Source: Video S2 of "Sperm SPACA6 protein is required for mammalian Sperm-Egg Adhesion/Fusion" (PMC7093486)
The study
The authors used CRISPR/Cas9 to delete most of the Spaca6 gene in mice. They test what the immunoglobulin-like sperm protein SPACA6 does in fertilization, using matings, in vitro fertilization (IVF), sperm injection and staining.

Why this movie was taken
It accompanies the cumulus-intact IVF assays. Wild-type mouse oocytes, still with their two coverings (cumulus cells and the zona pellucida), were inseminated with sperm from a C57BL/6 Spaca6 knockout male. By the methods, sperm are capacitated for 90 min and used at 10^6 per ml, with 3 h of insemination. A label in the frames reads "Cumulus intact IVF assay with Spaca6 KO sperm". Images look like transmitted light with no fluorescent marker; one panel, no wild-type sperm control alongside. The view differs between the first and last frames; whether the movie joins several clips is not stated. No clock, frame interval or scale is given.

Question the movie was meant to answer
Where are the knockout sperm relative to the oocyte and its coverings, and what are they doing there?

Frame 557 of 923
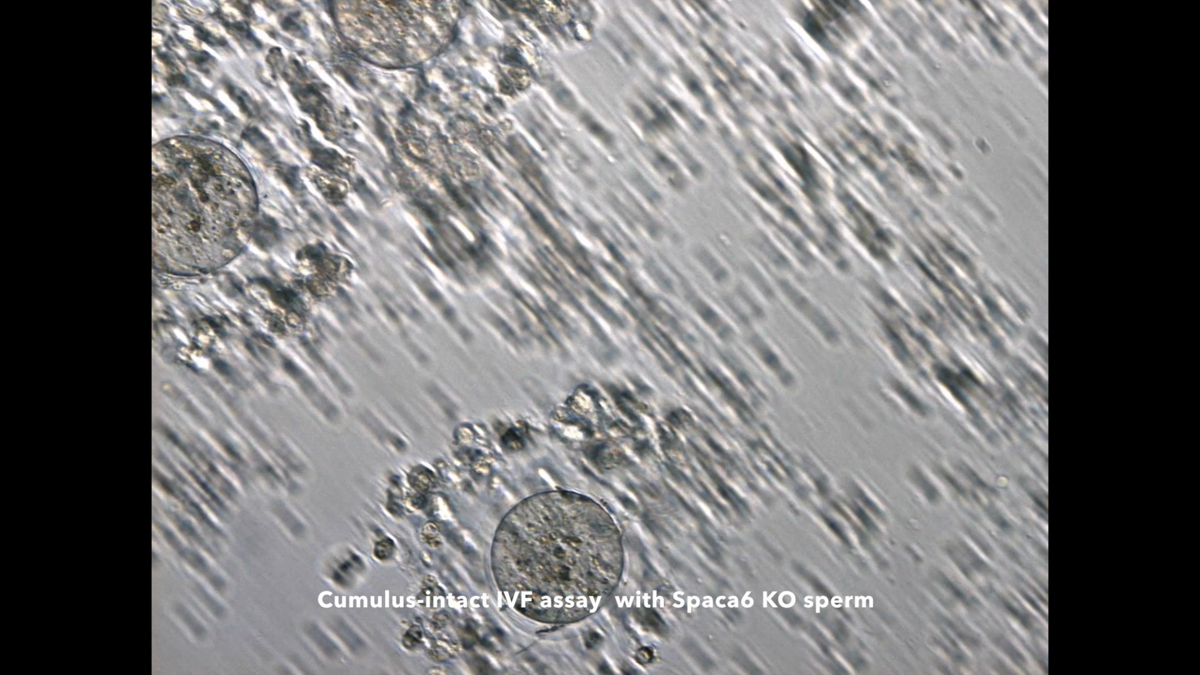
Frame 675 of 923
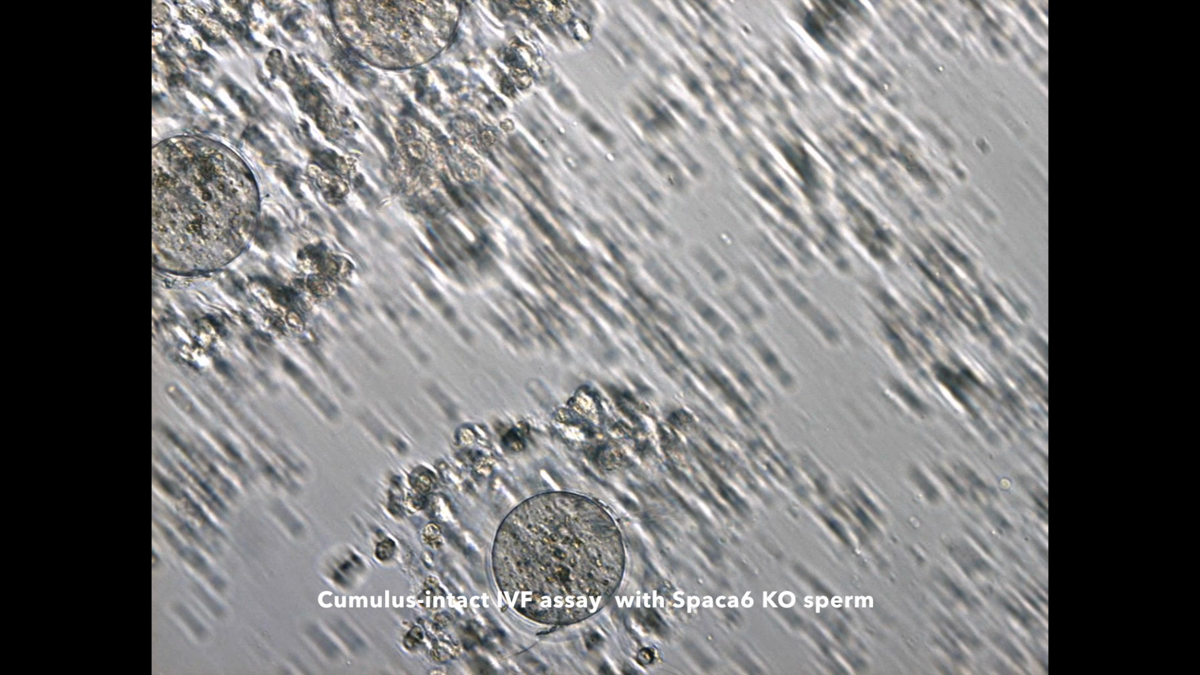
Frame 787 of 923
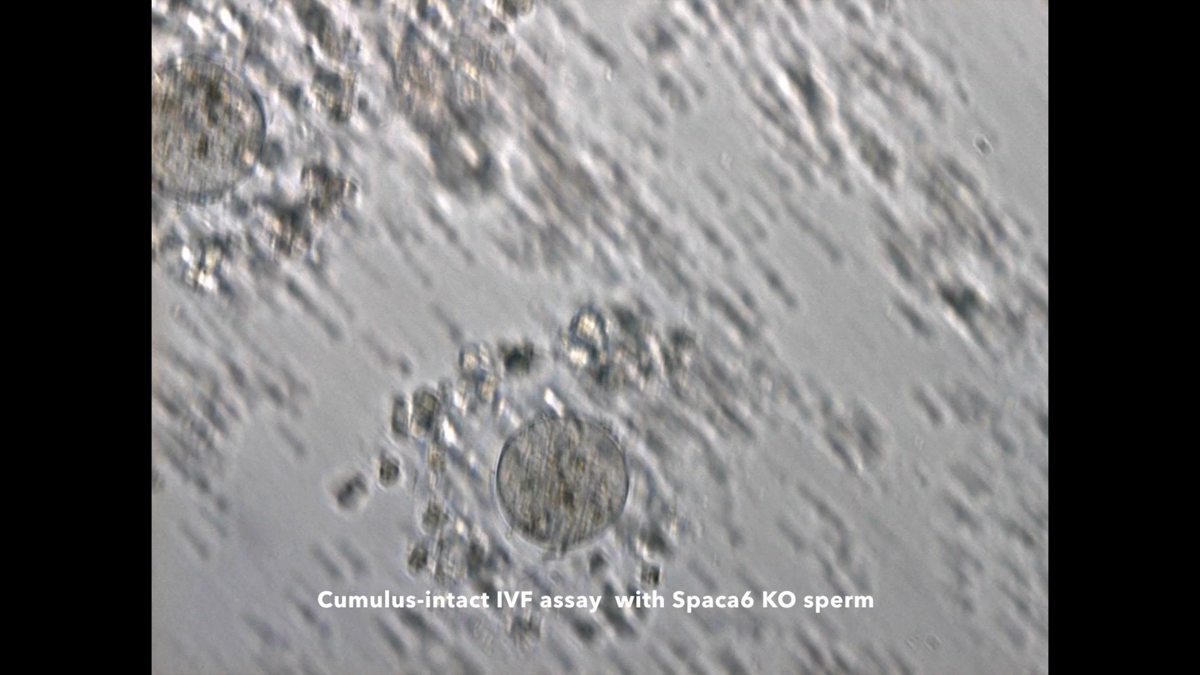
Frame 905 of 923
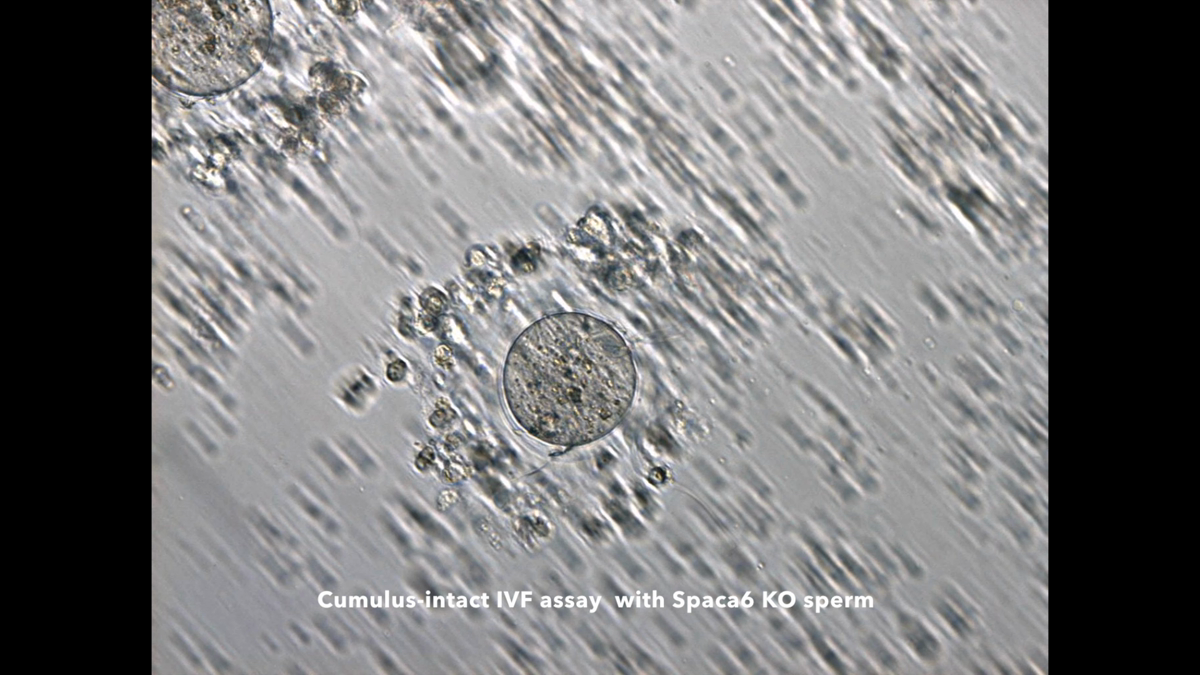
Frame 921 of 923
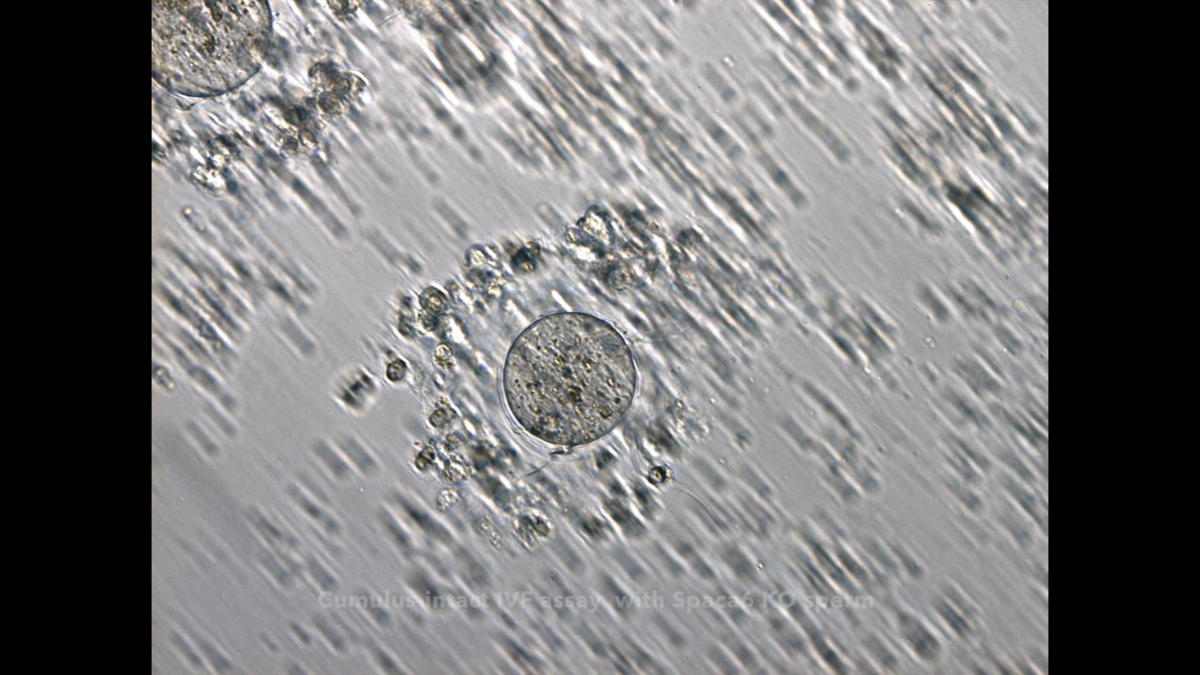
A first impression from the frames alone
Several Spaca6 knockout sperm stay motile beneath one zona. Seen: one to three dark heads slide back and forth between membrane and rim while the stage is still (clearest 571-733, still present 845-921), and none is seen entering. A similar collection moves in the outlying egg until it leaves view. Known: other mouse work found Spaca6-null sperm accumulating in this space without fusing (PMC7261011). Inference: the cumulus and zona are not the final stop, and without fusion the zona may have stayed open to later sperm. The mouse zona block is slow, so several sperm alone do not prove this. There is no wild-type comparison.

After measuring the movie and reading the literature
Fusion-defective mouse sperm swim beneath egg coat
In two of three eggs that could be examined, mouse sperm lacking SPACA6 appear to be moving in the narrow gap beneath the egg's outer coat, which is the result the paper made this movie to show and counted in its Figure 5.

To fertilize a mouse egg, a sperm must pass the cumulus cells and the zona pellucida, then fuse with the egg membrane from the narrow perivitelline space between zona and membrane. The first reader reported several Spaca6 knockout sperm still moving there.

What these movies cannot test comes first: there is no dye for fusion, no measure of zona state, no depth and no clock.

The observation holds, in 2 of 3 eggs examined. In the second-group egg the stage is still, yet a band just outside the membrane on the upper right flickers while the region a few pixels further out does not. A detector finds about 2.5 dark spots per distinct frame in both periods named, and few on control arcs. That number falls from 2.8 to 1.0 as the threshold rises, and close heads merge, so one to three heads by eye is the safer count. Spots lie within about 7 pixels of the membrane. Further out almost nothing is found, although planted spots there are recovered in 15-20 of 20 frames. Another head only rocks, with a tail-like line beyond the zona, and may be lodged in the coat. The outlying first egg also has moving heads. The middle egg shows none clearly, but is out of focus. Video S1, from natural mating, shows such sperm in about 5 of 6 eggs, with some tails beating outside the zona. Video S3 has no zona.

This supports half of the interpretation: for these sperm, cumulus and zona are not the final stop. The other half, a zona left open to later sperm because fusion failed, is not visible; no entry was detected.

The source paper already contains all of it. The video's title says sperm accumulate and swim in the perivitelline space. Figure 5 supplies the wild-type comparison: 50.5% of oocytes with perivitelline sperm against 8.2%, and about 1.15 against 0.13 sperm per oocyte. Figures 4 and 6 report no fertilization, and Figure 8 shows several knockout sperm around one egg. The Discussion makes the open-zona argument. A second group reported the same phenotype with a fusion assay, and recent imaging of mouse eggs describes a slow penetration block.

Wild-type sperm vanish from the space by fusing, so a higher count need not mean a more open zona. Adding fertilized eggs back gives roughly 0.6 wild-type entries per oocyte against 1.15, a modest excess by my inference. The finding is correct and already published, so it scores low.

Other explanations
1. Sperm on, in or above the zona, projected onto the margin: about 7% for the moving heads, higher for the rocking head whose tail crosses the zona. For: one plane, faint zona at upper right, Video S1 has zona-lodged sperm with beating tails outside. Against: heads stay at r 68-73 px; nothing convincing at 74-90 px with a working positive control.
2. Non-fused sperm simply stay visible, with no change in zona permeability: about 30% as the whole account of the high number. For: wild-type fertilized plus perivitelline-positive (46 + 8%, if few eggs are both) roughly equals 50.5% for knockout. Against: sperm number per oocyte is about twice the estimated wild-type entries.
3. Slow normal zona block makes several sperm ordinary. For: penetration block near 48 min and perivitelline sperm in some wild-type eggs. Against: 8.2% versus 50.5%.
4. Drift or repeated frames: under 1%.

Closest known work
PMC7093486 (source, opened): same movie, same observation, quantified, same inference; nothing is left as new. PMC7261011 (opened, passages): Spaca6, Sof1 and Tmem95 knockout sperm accumulate in the perivitelline space, with a Hoechst fusion assay; different knockout line, same phenotype. PMC12894720 (opened, passages): tracks sperm entering the perivitelline space of mouse oocytes; penetration block near 48 min, fusion block near 6 min; no Spaca6 knockout in the passages read. PMC7295574 (abstract only): TMEM95-null sperm penetrate the zona and bind but do not fuse. PMC7696028 (abstract only): sperm Itgb1 knockdown with perivitelline accumulation.

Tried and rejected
Drift and duplicate frames as the source of motion: rejected. Static texture or caption: control arcs quiet, caption elsewhere. Entry through the zona: no blob at r 74-90 px except 0.07 per frame at the lower thresholds; planted blobs recovered in 15-20 of 20 frames, but out-of-focus entry would be missed. Middle egg as a third case: no distinct moving head, uninformative. Wild-type comparison in the movies: none with zona-intact eggs; Fig. 5 used instead.

